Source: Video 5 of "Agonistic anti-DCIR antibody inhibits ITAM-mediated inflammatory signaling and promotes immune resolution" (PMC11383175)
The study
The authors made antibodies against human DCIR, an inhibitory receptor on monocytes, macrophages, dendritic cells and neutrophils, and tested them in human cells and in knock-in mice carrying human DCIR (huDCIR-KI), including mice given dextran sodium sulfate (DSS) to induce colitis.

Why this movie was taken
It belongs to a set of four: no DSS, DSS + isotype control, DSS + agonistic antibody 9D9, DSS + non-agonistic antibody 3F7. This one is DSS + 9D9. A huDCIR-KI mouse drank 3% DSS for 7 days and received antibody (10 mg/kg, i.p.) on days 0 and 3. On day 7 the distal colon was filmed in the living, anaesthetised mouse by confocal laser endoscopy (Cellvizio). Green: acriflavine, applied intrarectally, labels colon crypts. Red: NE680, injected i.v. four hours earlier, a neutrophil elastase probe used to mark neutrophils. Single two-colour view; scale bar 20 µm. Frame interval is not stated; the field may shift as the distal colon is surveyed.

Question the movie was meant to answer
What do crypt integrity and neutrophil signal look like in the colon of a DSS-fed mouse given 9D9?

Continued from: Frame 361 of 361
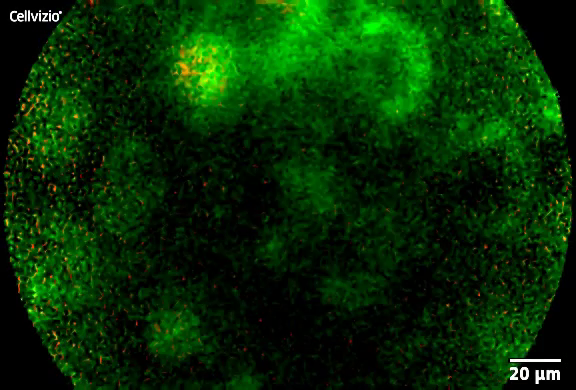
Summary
The colon epithelium is folded into crypts whose stem cells renew the barrier. DSS injures it, bacteria can then reach the lamina propria, and recruited neutrophils release elastase. DCIR restrains myeloid cells, so 9D9 could limit this damage.

On day 7, the survey first shows separate crypts with open lumens about 20-25 µm across (frames 1-50), some with acriflavine-stained collars. The mucosa moves as a connected sheet that slides, stalls and repeatedly reverses (back at frames 12-14, 18-24 and 32-35), probably under gut or probe movement; no crypt visibly fuses or collapses. More crypts enter through frame 126. From frame 156, a weakly stained zone with rounded patches lacking clear lumens appears beside open crypts, which persist around it (frames 230-320). One mottled patch beside it resolves into a crypt by frame 320, so depth or tilt explains part of this appearance. Most NE680 flecks stay fixed at the field margins while tissue passes. Some signal does travel with the mucosa: at the margin (frames 93-106), weakly on a rounded patch (frames 134-175), on an acriflavine-rich patch (frames 177-258), on another rounded patch (frames 258-275), at the margin again (frames 285-297), and most brightly in a crypt-sized body (frames 322-361), with a second body entering from frame 352.

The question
Partly answered. In this 9D9-treated mouse, many crypts remain open and separate (frames 1, 24, 50, 81, 275 and 320), but staining is uneven and integrity cannot be scored in the weakly stained zone (frames 156-361). NE680 is mostly fine, margin-fixed flecks that behave like noise. Tissue-linked signal is focal, usually weak, and found mainly in the second half; it includes one bright crypt-sized body, and no individual neutrophil is resolved. The movie therefore suggests substantial, patchy crypt preservation with low but not absent elastase signal.

The companion movies put this between extremes. Without DSS, closely packed collared crypts fill the view, with scattered NE680 flecks and no large bodies. With DSS and isotype, few crypt openings are recognisable and bright NE680 bodies recur. With DSS and 3F7, rounded patches lack open lumens and several NE680 bodies are usually in view. This direction fits protection by 9D9, but each condition is one selected movie with possibly different display settings, so replicate mice are needed to show cause.

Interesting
1. A rounded body rich in both NE680 and acriflavine moves with the tissue (frames 322-361), and weaker patches do the same earlier. They resemble the bodies in the 3F7 movie. They could be neutrophil clusters or elastase-rich exudate in crypts, or autofluorescent debris; bleed-through is unlikely, since equally bright acriflavine-stained mucosa lacks NE680. I am confident the brightest belongs to the tissue, but not of its identity. Ly6G and elastase staining of the same site, plus mice without NE680, would test this.

2. Rounded patches without lumens lie within weakly stained mucosa next to open crypts (frames 169-361). They could be crypts cut at another depth or epithelial islands surviving focal injury. One nearby patch resolved into a crypt, which favours depth; similar patches dominate the 3F7 movie but not the no-DSS movie, which keeps injury open. Depth stacks and matched EpCAM histology would distinguish these.

3. Mucosa between some open crypts takes strong acriflavine stain (frames 1-50). Surface closer to focus, thinner mucus or damaged cells could explain it. The staining is tissue-linked, but its cause is uncertain. Muc2 staining, a cell-death dye and a permeability tracer, with depth control, would help.

